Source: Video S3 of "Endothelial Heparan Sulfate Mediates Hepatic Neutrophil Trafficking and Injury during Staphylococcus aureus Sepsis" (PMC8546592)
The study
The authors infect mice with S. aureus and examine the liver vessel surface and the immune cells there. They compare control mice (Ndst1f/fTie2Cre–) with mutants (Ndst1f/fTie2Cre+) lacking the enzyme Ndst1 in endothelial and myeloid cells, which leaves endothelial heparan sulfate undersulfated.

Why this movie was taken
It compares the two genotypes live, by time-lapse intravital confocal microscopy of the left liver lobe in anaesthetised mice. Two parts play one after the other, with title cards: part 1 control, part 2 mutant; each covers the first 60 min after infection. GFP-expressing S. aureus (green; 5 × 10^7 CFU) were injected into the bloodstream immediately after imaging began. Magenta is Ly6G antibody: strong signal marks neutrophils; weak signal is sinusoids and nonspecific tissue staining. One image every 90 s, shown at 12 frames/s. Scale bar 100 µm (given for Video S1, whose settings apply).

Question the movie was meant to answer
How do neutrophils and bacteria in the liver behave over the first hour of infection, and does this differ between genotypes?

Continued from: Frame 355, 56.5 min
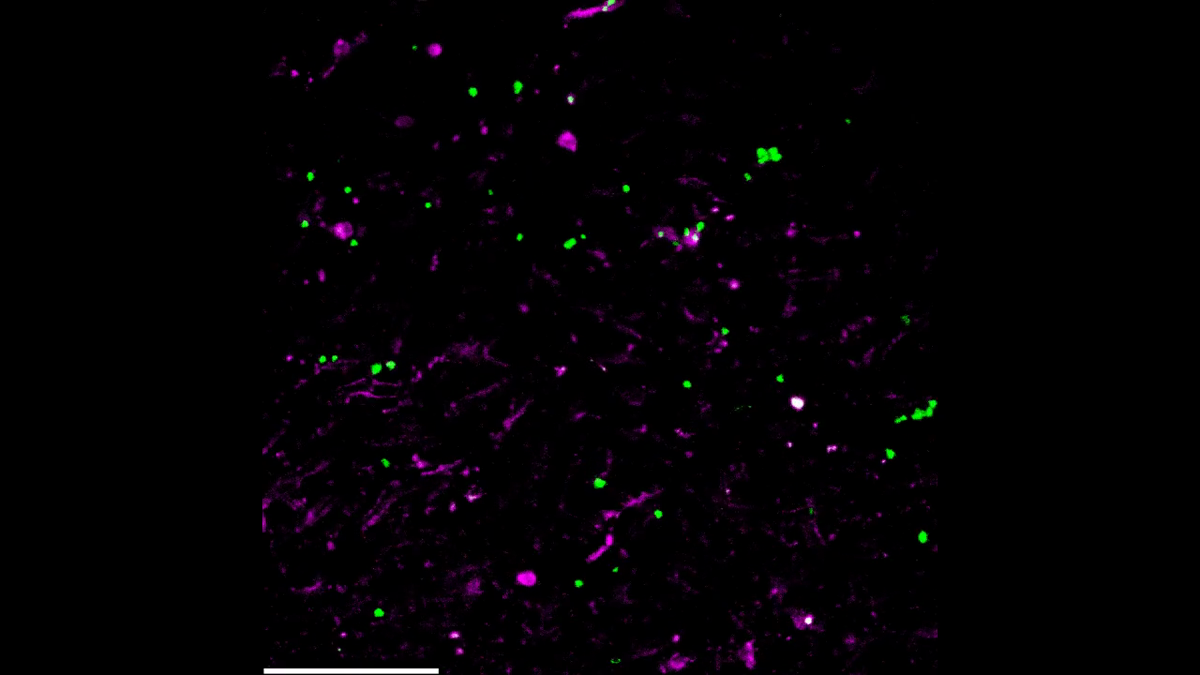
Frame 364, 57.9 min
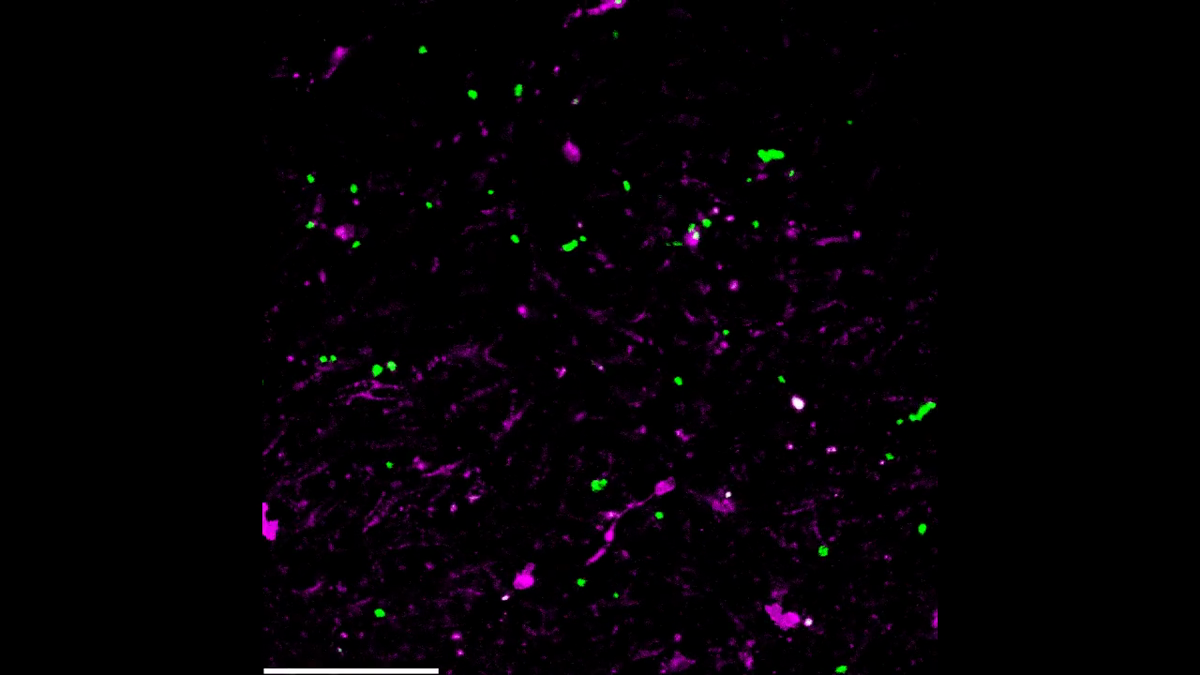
Neutrophils in the mutant liver become more active, extending along sinusoids and reaching new sites, so undersulfated heparan sulfate leaves room for crawling and perhaps recruitment. The cell noted earlier as a thin body pushes its leading end forward, then swells there into a rounded head on a long tether, as if most of its contents had passed through a narrow stretch; two cells in line could look similar. Another neutrophil enlarges at the field's edge, and two more expand beside small dual-signal spots. Those spots barely move as the cells reshape, so they may be autofluorescent rather than carried bacteria.

Contact remains reversible or hard to follow: a round neutrophil near a tiny *S. aureus* focus briefly shows signal in both channels, then disappears, leaving a GFP focus nearby. It may have released the bacteria or left the plane. The small creeping focus slips a further 14 µm or so without a neutrophil around it, while most large clumps stay anchored, though some compact. A few new foci appear, fitting continued arrival.

The sinusoid signal keeps brightening, so newly visible cells cannot simply be counted as arrivals, and net recruitment stays unclear.

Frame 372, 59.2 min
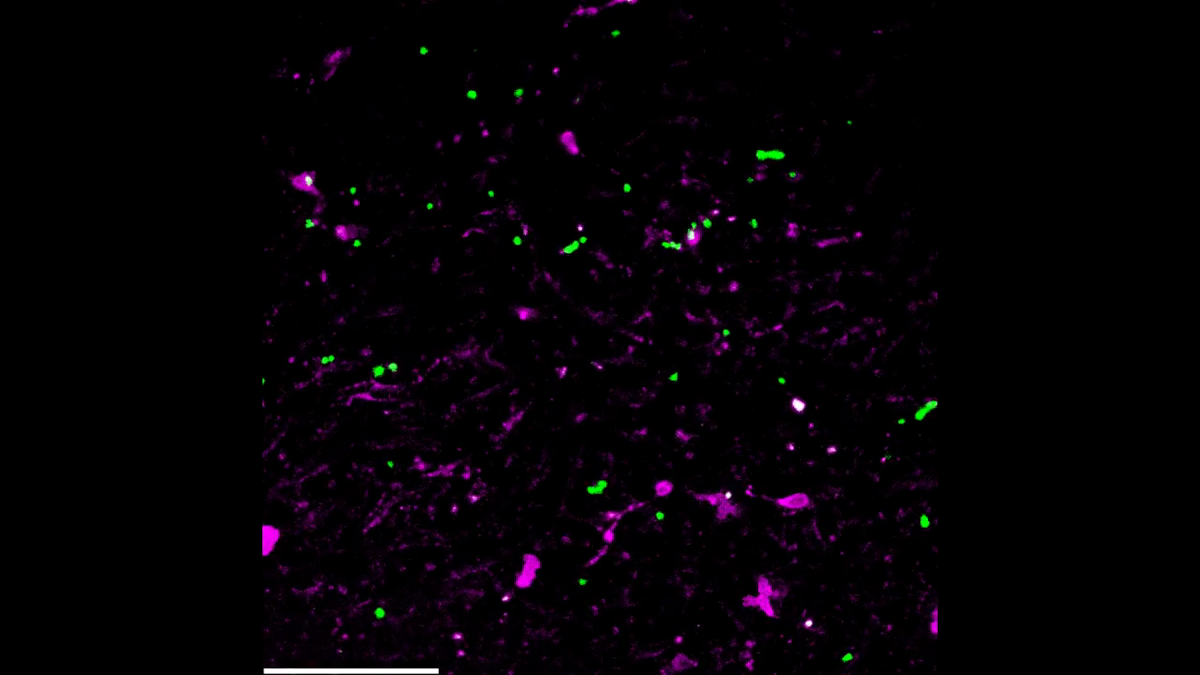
Neutrophils in the mutant liver now reach bacteria it already holds, as they did in the control. An *S. aureus* focus near the upper left edge sat bare until a Ly6G-bright cell appeared around it within one image step. Its GFP first lay at the cell's edge, then inside its outline, favouring uptake. Undersulfated heparan sulfate therefore does not block this encounter.

Another neutrophil comes into view beside the cell with a dual-signal spot, then moves about 35 µm in one step, trailing a thin tail. That suggests fast migration along a sinusoid, perhaps helped by flow. The lower right neutrophil leaves its dual-signal spot behind and spreads into several arms, probably probing a sinusoid junction; the spot's stillness again argues against carried bacteria. The rounded head on the long tether now looks separate, making two cells in line more plausible.

The upper bacteria-carrying neutrophil has mostly left the field with its load. One *S. aureus* clump vanishes without a visible neutrophil, through release or a depth shift.

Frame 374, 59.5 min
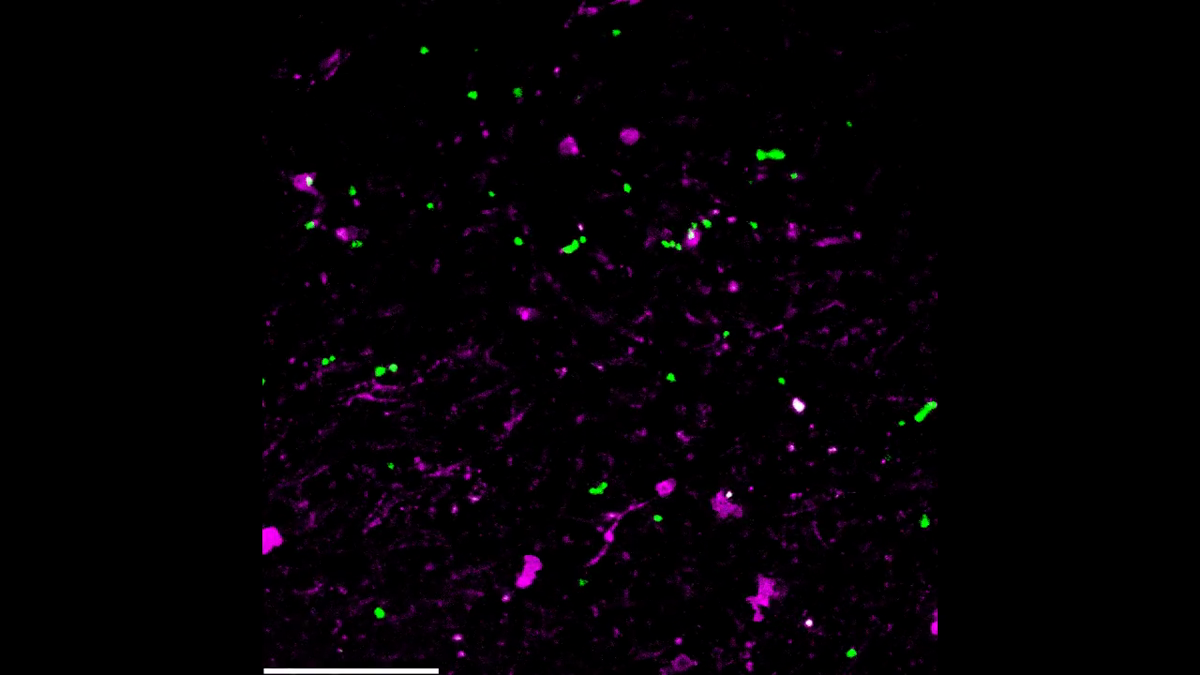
Neutrophils in the mutant liver come and go within a single image step while most *S. aureus* stays held. The fast cell with the thin tail is gone, leaving only faint Ly6G-positive fragments near its last position. Continued fast travel, release into flow or a move out of the plane could each explain this; since it was never seen in the same place twice, nothing shows that it had arrested. Meanwhile a round neutrophil about 10–11 µm wide appears in the upper lobe with no bacteria beside it, and its neighbour shortens and broadens.

Neutrophils that stay keep probing. The cell beside the central dual-signal spot withdraws its long arm and compacts, while the lower multi-armed cell pulls in a side arm and extends another, as expected when actin-driven protrusions compete before a cell commits to a direction.

The upper left neutrophil keeps its GFP inside its outline, still favouring uptake. With one visible loss and one gain, net recruitment remains undecided.

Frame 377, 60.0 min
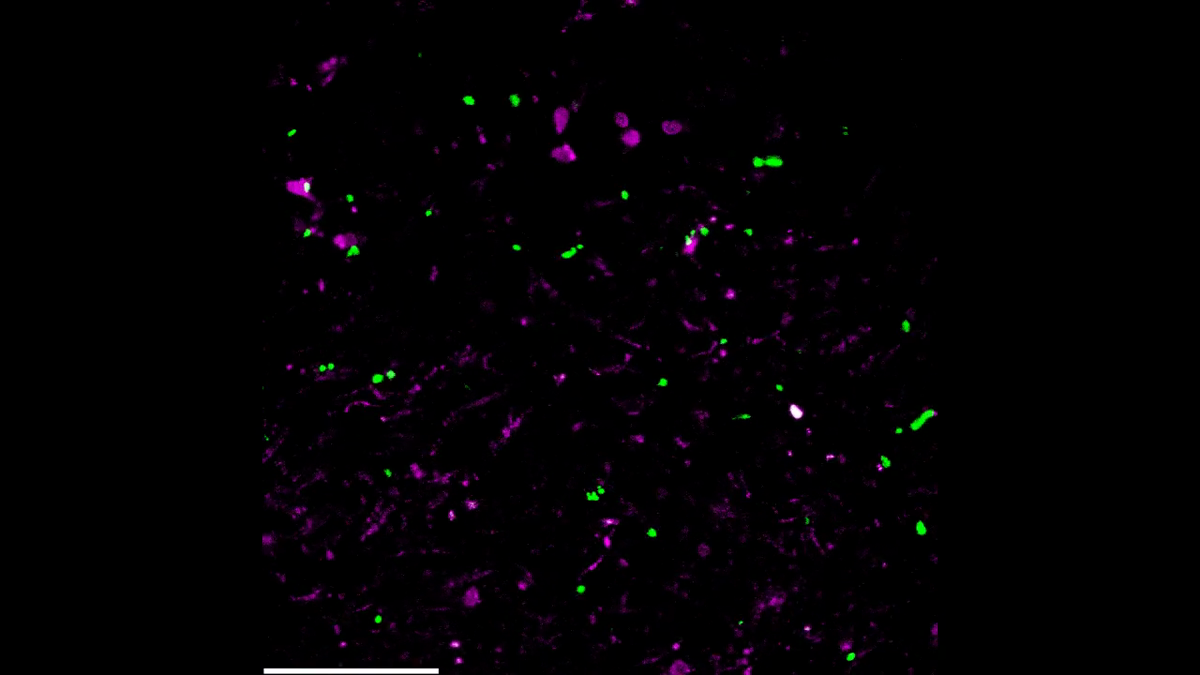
The mutant liver has shifted under the microscope, so the sudden loss of neutrophils should not be read as mass departure. Within one image step, nearly half an hour into this recording, fixed landmarks move together by about 4 µm and the Ly6G signal drops by more than a third, sinusoids included. Five or so large Ly6G-bright cells in the lower lobe vanish or fade to faint patches, including the multi-armed cell and the one beside the central dual-signal spot. That spot, which earlier stayed still while its neutrophil moved, disappears too, and several *S. aureus* foci drop out as others appear. Tissue drift into a slightly different depth explains this better than many cells detaching together.

In the upper lobe, two neutrophils become a loose group of five, compact or oval and with no bacteria touching them. They may be new arrivals, or cells brought into view by the same shift. The tether persists in pieces without its rounded head, favouring separate structures.

Most large *S. aureus* clumps remain, and the upper left neutrophil keeps its GFP, so bacterial retention continues. A thin GFP streak also comes into view; its shape alone cannot tell bacteria in flow from bacteria wedged along a narrow sinusoid.

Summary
Liver sinusoids filter blood: wall-bound cells, probably unlabelled Kupffer cells, hold bacteria while neutrophils patrol the vessels. Label times include title cards; at one image per 90 s, the control recording spans about 53 min and the mutant about 56 min, so 60.0 min lies only about 28 min into the mutant part.

In the control liver, nearly 30 *S. aureus* foci and about a dozen neutrophils were visible in the first image (19.1 min). Foci at first came and went, then mostly held (23.0 min). Neutrophils came to bacteria already held (27.3 min), surrounded some, and left or bypassed others (32.7 min). The control ended with just over 30 foci and perhaps 20–30 Ly6G-bright bodies of neutrophil size.

The mutant liver held about a dozen neutrophils and no GFP-only foci at 52.7 min. By 54.4 min about 40 foci had appeared, and most large clumps stayed. Neutrophils carried bacteria (56.5 min), stretched along sinusoids (57.9 min) and reached held bacteria (59.2 min). At 60.0 min the tissue shifted and many lower neutrophils left view. The recording continues to about 67 min on the labels: about 40 foci remain, single neutrophils still appear for one image or a few, and several gather at the lower edge in the last image.

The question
The movie answers this partly. In both genotypes, bacteria lodge early and mostly stay. Neutrophils crawl, contact some foci and probably engulf a few, while many foci remain bare (27.3, 57.9 and 60.0 min). Undersulfated heparan sulfate therefore does not abolish capture, retention or neutrophil movement.

Whether it reduces recruitment is only hinted at. Comparing first and last images, control bodies of neutrophil size rose from about 11–15 to 21–29, with similar sinusoid brightness. The mutant went from about 13–14 to 9–19, depending on the intensity cut-off, so it shows no clear gain. That fits weaker recruitment, but much of the control rise came with one sudden brightening of the whole field (23.0 min), and the mutant field brightened, then shifted and dimmed (60.0 min). There is one field per genotype, and deletion in myeloid cells prevents assigning any difference to endothelium alone.

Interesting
1. Some bacterial foci creep past stationary neighbours at roughly 1–2 µm per minute: 14–24 µm per interval in the control (27.3–32.7 min) and about 30 µm in all for one in the mutant (56.5–57.9 min and just after). Unlabelled cells may carry them, or they may slip along the wall. I am fairly sure of the movement, which remains after allowing for tissue drift, but unsure of the carrier. Labelling Kupffer cells, monocytes and platelets would test this.

2. Neutrophils appear around bacteria already held, but one leaves a control clump behind (32.7 min). Bacteria may pass from Kupffer cells to neutrophils, often incompletely. I am fairly sure of the contacts, less sure of uptake. Three-dimensional imaging with acid-sensitive bacterial dye, with and without Kupffer-cell depletion, would separate engulfment from overlap.

3. Mutant clumps become multi-lobed within a few images (54.4 min), and two are about 15–19 µm long from 56.5 min onward, with little further growth. Holders may collect successive bacteria, or bacteria may agglutinate on fibrin. I am fairly sure growth alone is too slow, unsure of the mechanism. Fibrin labelling, and bacteria lacking coagulase, would test agglutination.

